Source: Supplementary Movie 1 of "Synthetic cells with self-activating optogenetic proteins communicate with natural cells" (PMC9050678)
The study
The authors build synthetic cells, giant lipid vesicles with no living cell inside, and test whether light made by a luciferase can be used as a signal within them or to natural cells.

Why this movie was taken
It checks a fusion protein, Gluc-iLID, made of Gaussia luciferase (emits blue light when it oxidises its substrate, coelenterazine) joined to the light-responsive protein iLID. A his-tag on the luciferase end is designed to bind nickel-carrying lipids in the vesicle membrane. The vesicles were incubated with the protein and imaged after adding coelenterazine (100 µM final). No excitation laser was used, so the signal, shown in cyan, is meant to report light from the luciferase reaction, not fluorescence. Single panel, inverted microscope, 40x objective, EMCCD camera. The printed clock runs from 0.0 to 88.6 s, about 0.2 s per frame (the methods state 400 ms exposure). The moment of substrate addition relative to the clock is not stated. Scale bar 50 µm.

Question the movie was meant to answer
Is light detected from the vesicles after coelenterazine is added, and if so, when and where?

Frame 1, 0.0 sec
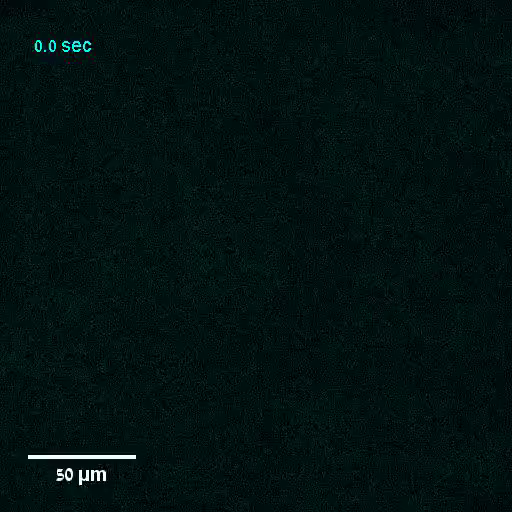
The synthetic cells here are giant lipid vesicles whose nickel-carrying lipids should hold the his-tagged Gluc-iLID on the membrane, with the protein supplied from outside. Gaussia luciferase needs no ATP: it oxidises coelenterazine with dissolved oxygen, releasing CO2 and a blue photon, and in other work its output is typically a flash that decays quickly. In iLID, blue light excites a flavin in the LOV2 domain, which loosens a helix and exposes a peptide that binds the partner SspB. Fusing the two puts the light source beside its receiver. The movie can test only the first half, whether the luciferase works and where it emits. Membrane-bound enzyme should outline the vesicles as rings, while unbound enzyme should make the surrounding solution glow.

At clock 0.0 the luciferase is producing no detectable light: the field, including the close-up, holds only faint noise, with no rings and no glow in the solution. Because no laser is used, vesicles without an active reaction are invisible, so this darkness does not show that vesicles or protein are absent. Most probably coelenterazine has not yet been added or has not reached the enzyme here, although emission below the camera's detection limit would look the same.

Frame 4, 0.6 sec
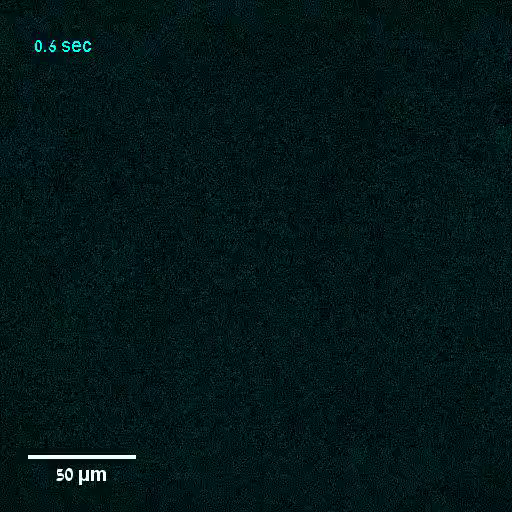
The luciferase still gives no light that can be assigned to a vesicle: by 0.6 s no membrane has appeared as a ring, and no part of the field stands out as a source. The whole field has nevertheless brightened, by about a third over its level at 0.0 s, evenly and in the places where no vesicle will be found as well as elsewhere.

An even rise before any membrane shows is what light from unbound Gluc-iLID in the solution, or from many vesicles far out of focus, would give as coelenterazine arrives. It could also be stray light while the substrate is pipetted in, or a change in the recording, so I take it as a possible start of the reaction and not as proof. Gaussia luciferase turns over as soon as it meets coelenterazine, so on the membranes in this focal plane the likely limit is delivery of substrate by mixing and diffusion, not the enzyme's chemistry.

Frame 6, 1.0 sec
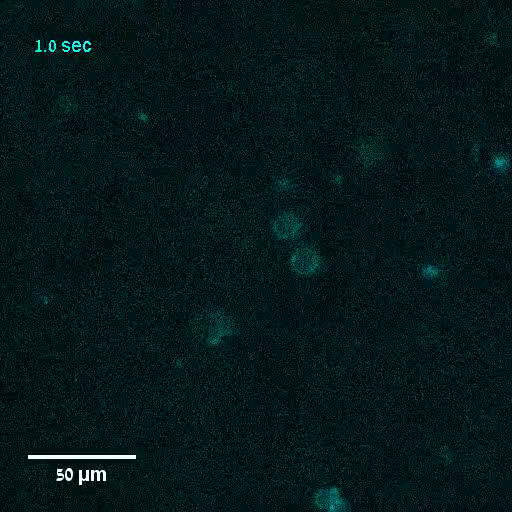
The luciferase reaction has become detectable on the synthetic cells. Faint patches at 0.8 s become, by 1.0 s, two distinct vesicles, each with a membrane about 10 µm across inside a blurred edge of about 13 µm, plus blurred or clustered bodies and small bright spots, probably smaller vesicles or lipid-protein aggregates. The central pair brightens in place, so these vesicles were already there, dark. They already outshine the space between them, so enzyme is concentrated on lipid, as his-tag capture predicts. The even glow that filled the field by 0.6 s remains but has stopped rising, so it came before the vesicle light and does not spread from these vesicles. The lower of the pair has a slightly stronger rim, consistent with a glowing membrane, although widefield light from its top and bottom fills in the disc.

Sources across the field appear within about 0.4 s. Small-molecule diffusion would cover only some 20 µm in that time, so mixing flow probably delivered the coelenterazine. Brightness differences could reflect bound enzyme, local substrate or focus.

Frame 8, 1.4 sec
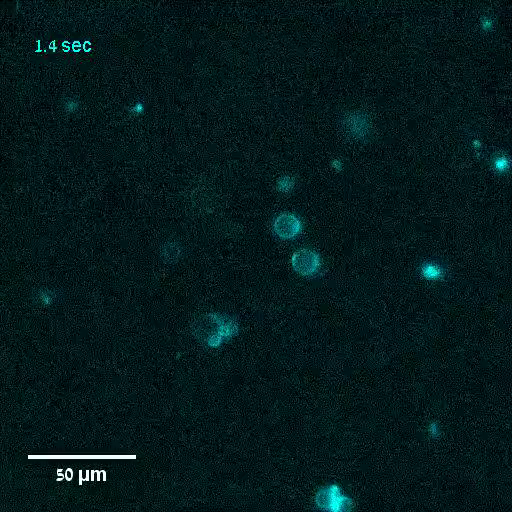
The luciferase output is still rising steeply, and its light now clearly outlines the membranes. The central pair more than doubles its light between 1.0 and 1.4 s, though each step is already a little smaller than the last. Both vesicles show a rim brighter than their interior, which is what his-tagged Gluc-iLID held by nickel lipids should give; enzyme filling the lumen would be brightest at the centre. Between the vesicles the faint even glow hardly changes while the membranes climb, so most of the new light comes from lipid-bound enzyme. The cluster below the pair resolves into adjoining vesicles, brightest where they crowd together, probably because more membrane overlaps there. A fainter ring emerges to its upper left, perhaps carrying less enzyme or receiving substrate later.

The rise without decay suggests that coelenterazine is still reaching the enzyme faster than the flash fades. Several blurred or small bodies drift 12–13 µm in roughly the same direction, far beyond Brownian motion, while the central pair stays put, probably settled on the glass. This supports flow as the means of substrate delivery.

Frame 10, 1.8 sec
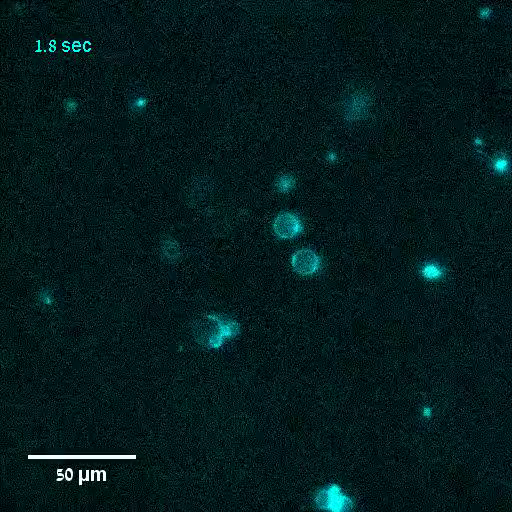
The luciferase is still turning over coelenterazine faster on the membranes, but the rise is flattening: the central pair gains about a quarter between 1.4 and 1.8 s, after more than doubling in the previous 0.4 s, and nothing has faded. Delivery and consumption of substrate may be approaching balance, though the brightest bodies are nearing saturation and cannot show it. The faint even glow between vesicles gains little.

In the cluster, light is strongest where smaller vesicles press against a larger one, whose free membrane stays faint. Two apposed membranes would roughly double the signal; any excess could mean that the smaller vesicles carry more enzyme or that membrane folds there. The upper central vesicle's brighter side may likewise be an attached small vesicle.

Loose bodies keep drifting the same way, by about 3–9 µm in 0.4 s, somewhat less than before. The central pair remains still, as expected if settled on the glass.

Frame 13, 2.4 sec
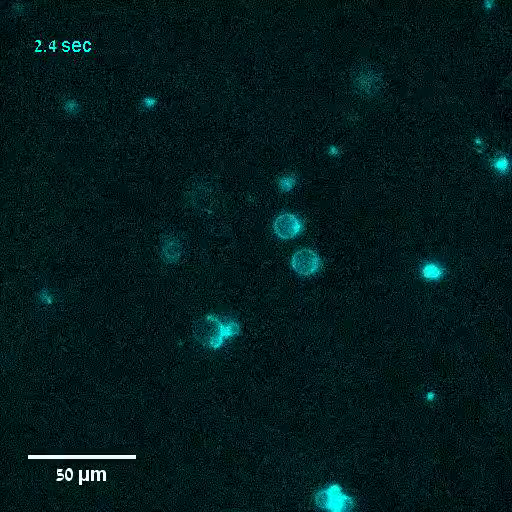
The luciferase is closing on its peak: the central pair gains only a further 10% or so from 1.8 to 2.4 s and keeps bright rims. Coelenterazine supply and enzyme turnover are therefore probably near balance, with flash decay not yet visible. The small vesicle left of the pair lags, gaining more than half again in the same interval, which fits later substrate arrival or a rise into focus. Lasting brightness differences between neighbours bathed in the same solution make unequal enzyme loading likely, though height in the sample could contribute. The faint even glow between vesicles no longer rises.

Flow continues and begins to turn. The large blurred body travels about 12 µm in 0.6 s and veers sideways from its earlier course, while sharper spots move roughly 3–7 µm and the central pair stays put. This gradient fits shear above the glass, with out-of-focus vesicles higher up moving fastest. Directions differ between bodies, so the current is not uniform.

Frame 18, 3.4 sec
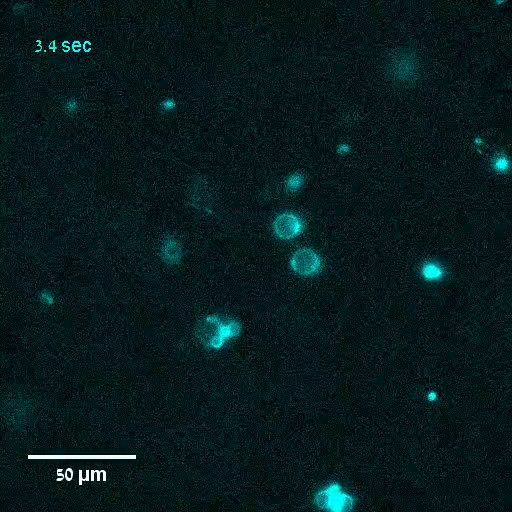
The luciferase reaches its peak and holds it. From 2.4 to 3.4 s the central pair's rims change by only a few per cent, so coelenterazine is probably not yet exhausted and the enzyme has not lost enough activity to show. The faint even glow between vesicles is steady.

In the cluster, one bright knob against the large vesicle now resolves into a small ring with a darker centre. It is therefore probably a vesicle with its own luminous membrane, which supports crowded small vesicles, rather than only folds or aggregates, as the source of the extra light there.

Moving vesicles carry their light with them and leave no visible trail, consistent with stable his-tag capture over seconds. The current has swung round by roughly a right angle since 1.8 s: the large blurred body covers about 18 µm in this second on its new course. Sharper drifting spots cover roughly 1–9 µm, and a faint out-of-focus glow enters beside the cluster's outer side, probably a vesicle brought in by the current.

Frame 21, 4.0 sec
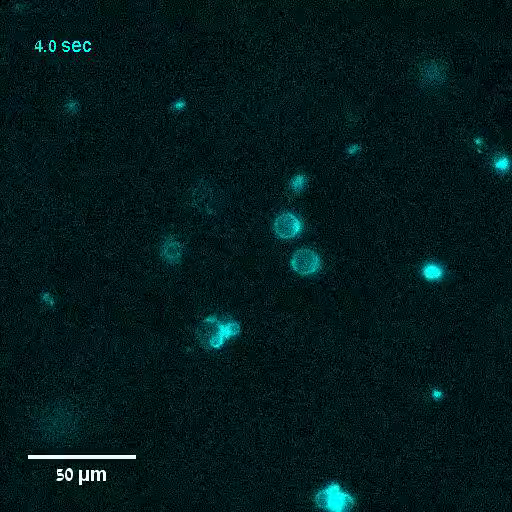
The luciferase reaction stays near its peak: the central vesicles' light falls by no more than about 5% between 3.4 and 4.0 s, which is close to flicker, so neither loss of substrate nor loss of enzyme activity is yet clear. The small vesicle left of the pair and the cluster are also level. The membranes remain far brighter than the faint even glow between them, so most detectable emission is still from lipid-bound enzyme.

The faint body above and left of the central pair shows a weak ring that stays in one place. It is probably a settled vesicle whose membrane carries little enzyme, or lies out of focus.

The current has not died away. The diffuse vesicle near the cluster travels about 20 µm in 0.6 s and the upper one about 14 µm, while sharper drifting spots move roughly 2–5 µm and the central pair stays fixed. This strengthens the case for shear above the glass.

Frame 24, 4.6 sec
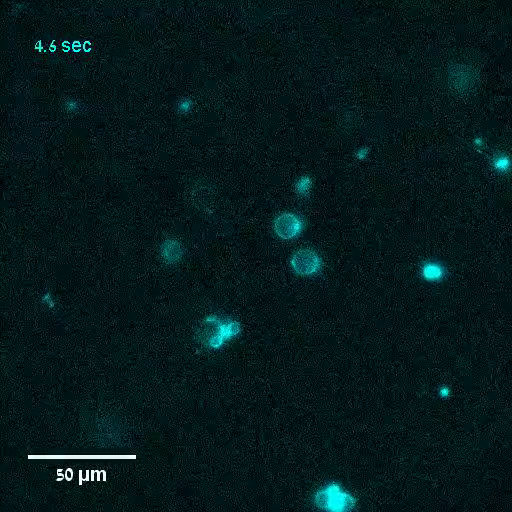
The luciferase's light output has begun to fall. From 4.0 to 4.6 s both central vesicles lose a little under 10% while staying fixed, and the cluster weakens slightly too; the saturated bodies cannot show a small loss. A shared decline in settled vesicles is what the start of the Gaussia luciferase flash decay would give, through enzyme inactivation during turnover or falling coelenterazine. The loss is small, so flicker alone cannot be ruled out from this interval.

The pair keep luminous rims of the same diameter, so a loss of focus is not needed to explain the dimming. The weak ring above and left of the pair stays in place near the noise.

Flow persists: the two diffuse bodies travel about 14 and 23 µm, the sharper drifting spots 3–4 µm, and the pair remains fixed.

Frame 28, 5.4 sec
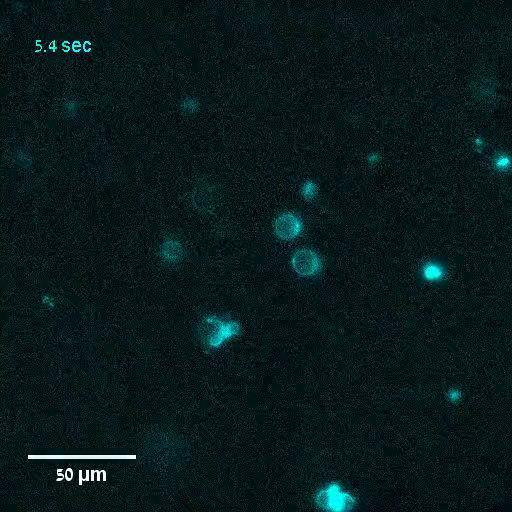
The flash decay of the luciferase is under way. The central pair, fixed in place, loses roughly another 13% from 4.6 to 5.4 s, and the cluster and the small vesicle left of the pair dim by about a tenth alongside the drifting spots. Because settled and moving bodies fade together, flow carrying vesicles out of focus cannot be the main reason. Inactivation of Gaussia luciferase during turnover and a fall in coelenterazine at the membranes would both do this. The brightest bodies are still saturated and hide their loss.

The pair's rims remain brighter than their interiors at the same diameter, so the enzyme is still on the membrane while its output falls. Some drifting spots also blur, so their fading includes a change of height.

Flow continues: the diffuse lower body travels about 27 µm and the upper one about 11 µm, while sharper drifting spots move 2–6 µm and the pair stays fixed, still consistent with shear above the glass.

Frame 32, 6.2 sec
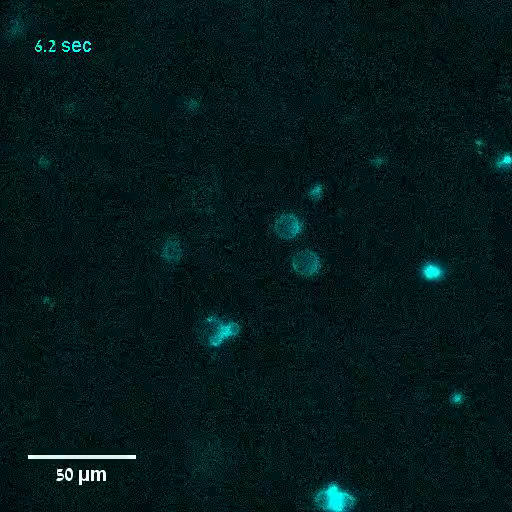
The luciferase's light output falls faster: the central pair, fixed in place, loses a further 15–20% from 5.4 to 6.2 s and now stands near two thirds of its peak. The cluster and the stationary small spot beyond it also weaken, so flow carrying vesicles out of focus cannot explain the loss. Falling substrate near the membranes or inactivation of Gaussia luciferase during turnover would both produce this, and the movie cannot separate them. The pair's rims stay brighter than their centres at the same diameter, so enzyme still appears held on the membrane. The faint even glow between vesicles does not fall with them: it neither gains light, as it might if active enzyme were leaving the lipid, nor shows the same rapid decay. The saturated bodies could hide a loss.

Flow continues: the diffuse lower body moves about 20 µm, the upper one leaves the field, and sharper spots move 1–4 µm. The elongated body above the pair changes its tilt, probably tumbling in the shear.

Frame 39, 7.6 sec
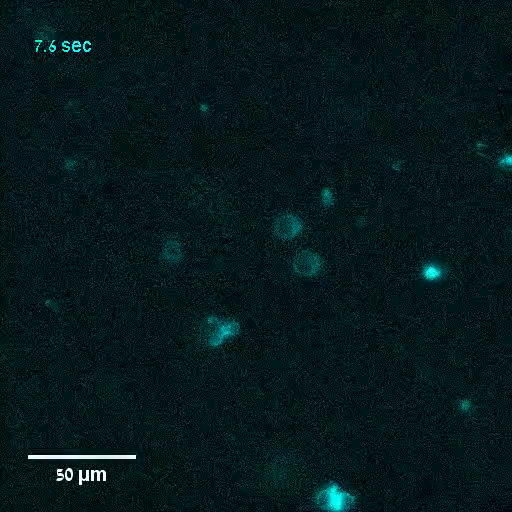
The luciferase reaction is now declining steeply. From 6.2 to 7.6 s both central vesicles lose about a third of their light and pass half of their peak at about 7.0 s, yet their rims keep the same diameter, so defocus is a poor explanation. The cluster fades in place too, and the very bright body beside the pair shrinks slightly in apparent size, as expected when a saturated source weakens. A loss shared by neighbouring vesicles and aggregates suggests a common cause, probably the Gaussia luciferase flash decay through substrate depletion or enzyme inactivation. The faint even glow between vesicles barely changes, giving no sign of released enzyme.

Focus still alters individual sources: one drifting spot above the pair sharpens, while the one at the far lower side tightens and then blurs.

The current has not slowed. The diffuse lower body travels about 35 µm in 1.4 s, roughly its earlier speed, against 5–12 µm for sharper spots, and the elongated body keeps rotating, now nearly upright.

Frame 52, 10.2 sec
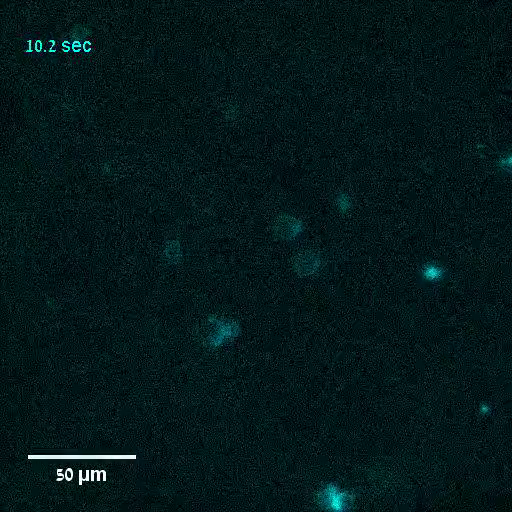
The flash decay of the luciferase is now clear and begins to level out. From 7.6 to 10.2 s both central vesicles lose nearly half their remaining light and fade in place to faint discs at about a quarter of their peak, their rims barely distinguishable. The very bright body beside them stays put but loses its saturated core, so even a source that could have hidden a loss is weakening. The cluster's free membrane is almost gone while its crowded junctions remain visible, as expected if all membranes lose a similar fraction and those that started brighter stay detectable longer. The upper central vesicle keeps a brighter side, which supports an attached small vesicle.

Settled and drifting bodies fade alike, so the cause acts throughout the field. Gaussia luciferase is inactivated by its own reaction in other work, and fresh substrate did not restore it (PMC7324543). Its output also falls very steeply with coelenterazine concentration (PMC3387026), so dilution of the incoming substrate as it mixes would dim every membrane as well. The movie cannot yet choose between them. The faint even glow between vesicles falls very little meanwhile.

Drifting spots cover about 8–17 µm in 2.6 s, perhaps slightly slower than before. The diffuse lower body is too faint to measure reliably.

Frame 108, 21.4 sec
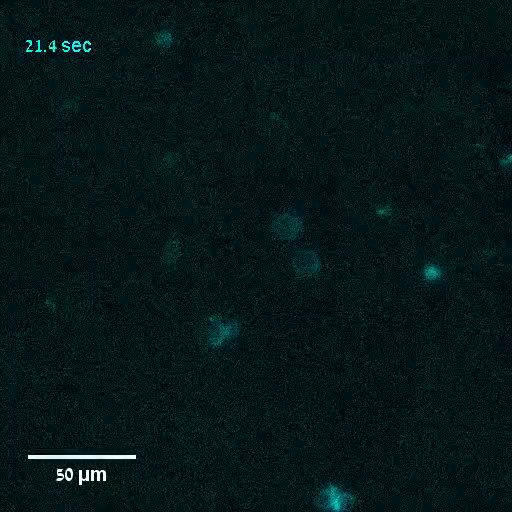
The luciferase reaches its lowest output and then starts to recover. The central pair keeps dimming to a trough at about 14 s, a little under one fifth of its peak, and by 21.4 s both vesicles have gained about a quarter from there. The small vesicle left of the pair turns upward as well; the bright body and the bodies at the lower edge do so slightly later, after about 16–17 s. The bright body's apparent width does not change, so the turn is not a change of focus. The field between vesicles dims slightly over the same time, so a change of recording gain does not explain it either.

If irreversible inactivation were the whole story, light could only fall. Either more coelenterazine is now reaching the membranes, to which Gaussia luciferase responds very steeply in other work (PMC3387026), or fresh enzyme is binding, or inhibited enzyme is recovering. The movie does not separate these.

The current weakens: the body crossing the upper field slows from about 5 to 2–3 µm/s while becoming more compact, probably nearing focus.

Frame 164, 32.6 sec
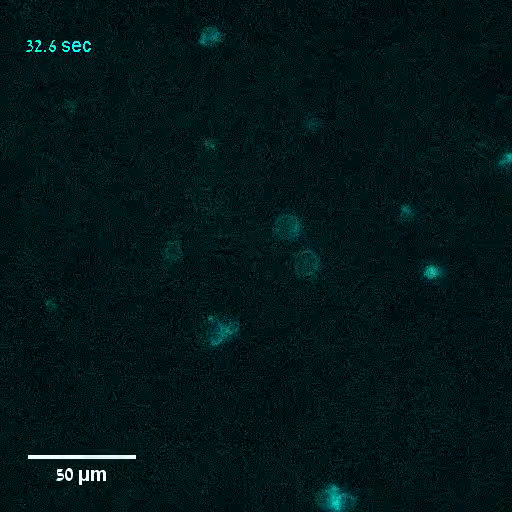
The luciferase is recovering: from 21.4 to 32.6 s the central pair gains about 40%, and the small vesicle left of it, the cluster and the bright body beside the pair all brighten in place over the same seconds. The rise is too slow and too widely shared for flicker. The bright body keeps the same apparent width, so it is not moving into focus, and the field between vesicles dims slightly, so the recording has not simply become more sensitive.

More light from membranes whose enzyme had just dimmed means that the flash did not leave Gaussia luciferase permanently spent. Renewed coelenterazine supply as the added drop evens out through the sample is a simple explanation; binding of unused enzyme from the solution, or relief of a reversible inhibition, could add to it. The lower vesicle's rim becomes clearer by the end, so the his-tag still appears to hold enzyme on the membrane.

One drifting spot above the pair sharpens, then blurs, as if passing through the focal plane.

The current persists but is slower: the body crossing the upper field moves steadily at about 2 µm/s and other drifters at 1–2 µm/s, while several small bodies stay put with the pair.

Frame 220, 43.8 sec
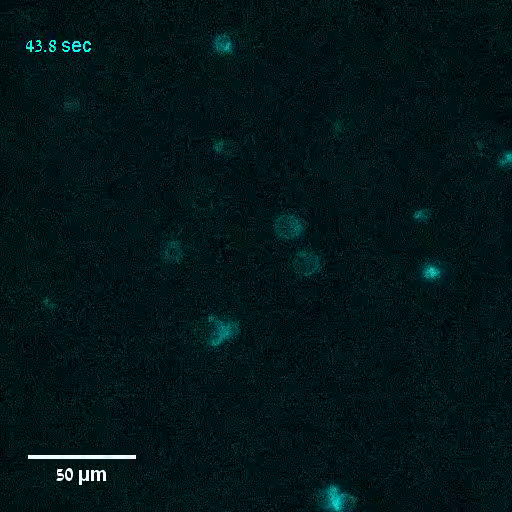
The luciferase's recovery continues but slows: from 32.6 to 43.8 s the central pair gains less than a tenth, and the cluster, the bright settled body and the small vesicle left of the pair gain about 10–20%. The current meanwhile weakens: the body crossing the upper field slows from about 2 to 0.6 µm/s, and other drifters move at roughly 0.5–1 µm/s. Light thus rises while flow dies away, so the emission is not driven by the flow seen here. Over 11 s diffusion alone could carry coelenterazine about 100 µm, enough to even out small differences in supply, and a slowing rise is what such levelling would give. The movie does not show whether substrate or active enzyme sets the rate.

Drifting bodies also reveal their structure as they slow. The upper one resolves for several seconds into a small ring with a brighter side, so it is probably a vesicle with a smaller one or an aggregate attached. An elongated body to the right of the pair changes its tilt repeatedly, consistent with tumbling. The small vesicle left of the pair again shows a faint rim, so detectable enzyme activity remains on lipid.

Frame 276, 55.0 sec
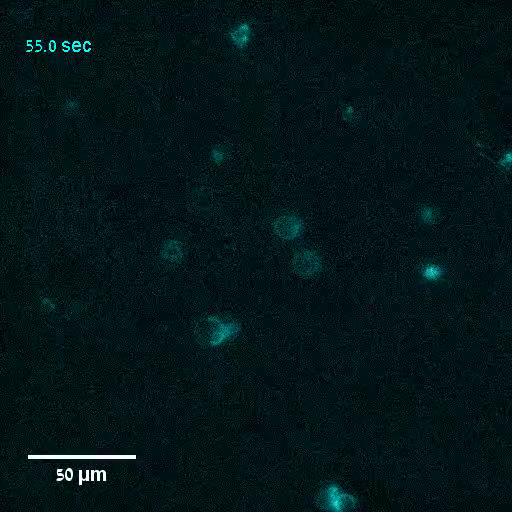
The luciferase passes a second, broad maximum. From 43.8 to 55.0 s the central pair changes by only a few per cent, highest at about 47 s at roughly twice its level in the trough but only a third of its first peak; the bright settled body and the small vesicle left of the pair level off nearer the end of the interval. The second maximum being so much lower than the first fits a lasting loss of part of the active enzyme, a lower coelenterazine concentration than in the first seconds, or both. The large vesicle's free membrane in the cluster is again visible as a faint outline, so it too carries working enzyme.

The common current has become weak and uneven. The uppermost vesicle and one spot above the pair still move about 8–9 µm in roughly the same direction, too far for Brownian motion, but another spot shifts only 4 µm a different way and the elongated body wanders out and partly back. The upper vesicle shows an uneven ring as it turns, supporting attached lipid or a smaller vesicle.

The upper central vesicle keeps its brighter side, as it did during the first peak, so a small vesicle attached there remains likely.

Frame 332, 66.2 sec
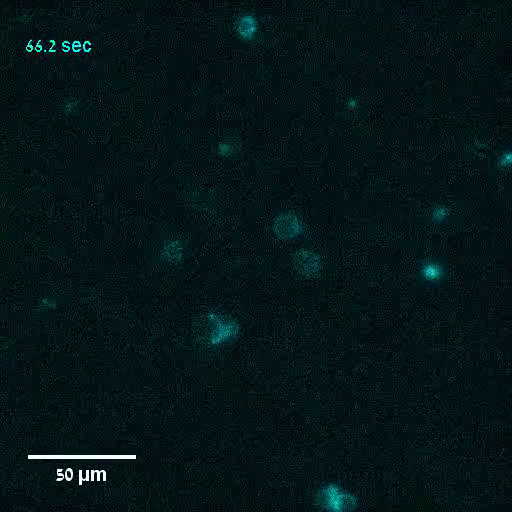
The luciferase begins a second, much slower decline. From 55.0 to 66.2 s the central pair loses about a tenth, the bodies at the lower edge lose as much and the bright settled body slightly less. The cluster's large free membrane does not follow: averaged over a few seconds it holds its level, so its faintness in single frames is noise. A gradual loss over tens of seconds, unlike the first decay over a few seconds, would fit slow consumption of coelenterazine in the sample or slow loss of active enzyme. There is no brightening around the vesicles that would suggest enzyme leaving the lipid.

The uppermost vesicle turns from a lopsided body into a compact ring about 10 µm across with a darker centre. Its membrane clearly carries the enzyme, and any attached lipid has probably rotated out of view or out of focus.

Four suspended bodies move about 4–6 µm, all with a component toward the same side. Brownian motion of vesicles this size would probably give only 1–2 µm, so a weak current of about 0.5 µm/s survives.

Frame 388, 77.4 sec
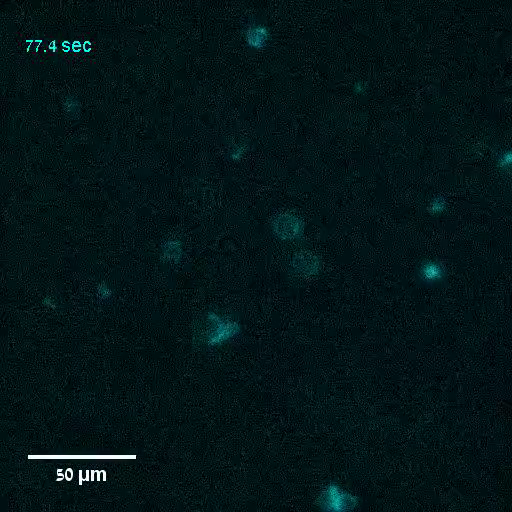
The luciferase's slow decline continues: from 66.2 to 77.4 s the central pair, the bodies at the lower edge and the bright settled body each lose about 7–10% when flicker is averaged out. The cluster's large membrane and the small vesicle left of the pair hold nearly level, so the loss is not equal on every membrane; different enzyme loading, local substrate or small changes of height could cause that. Most emission still comes from the membranes, well above the faint field between them.

A small body above the cluster, on its outer side, glimpsed faintly before, becomes distinct from about 73.6 s and grows more compact. It is probably a lipid-bound source entering focus, since new enzyme activation this late is unlikely.

The uppermost vesicle turns from a ring into a lopsided body and back toward a compact, uneven disc, so attached lipid again seems likely. It travels about 7 µm, too far for Brownian motion at its size, while other bodies move 4–8 µm in diverging directions. Weak local flows therefore remain.

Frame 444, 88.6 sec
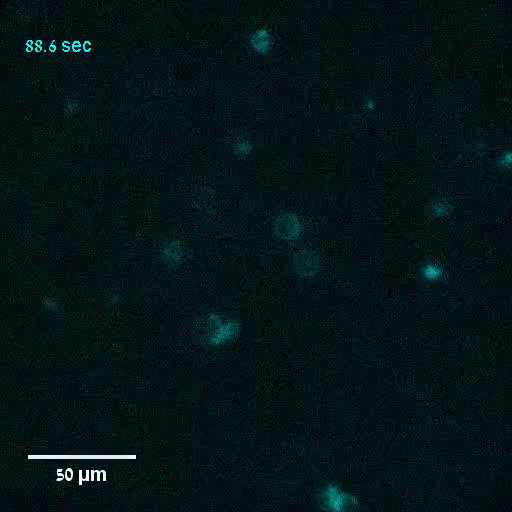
The luciferase is still working on the lipid when the recording ends, with output still sinking slowly: from 77.4 to 88.6 s the central pair loses a further 12–18% and the bodies at the lower edge about a tenth, leaving the pair at around two thirds of its second maximum. The bright settled body and the cluster lose a little less. Detectable Gluc-iLID activity has thus lasted over a minute beyond the flash, so some coelenterazine and active enzyme must remain.

The small body above the cluster sharpens around 86.8 s and almost disappears by 88.6 s while drifting about 6 µm. Passage through the focal plane explains this better than its reaction starting and stopping. Suspended bodies move about 3–10 µm, all with a component toward the same side, so a weak current still runs.

Overall, the movie shows light at lipid vesicles and aggregates from about 0.8–1.0 s, with rims supporting membrane capture, in three phases: a flash over in about 10 s, a partial recovery up to about 50 s, and a slow decline. It does not test nickel dependence or whether this light activates iLID.

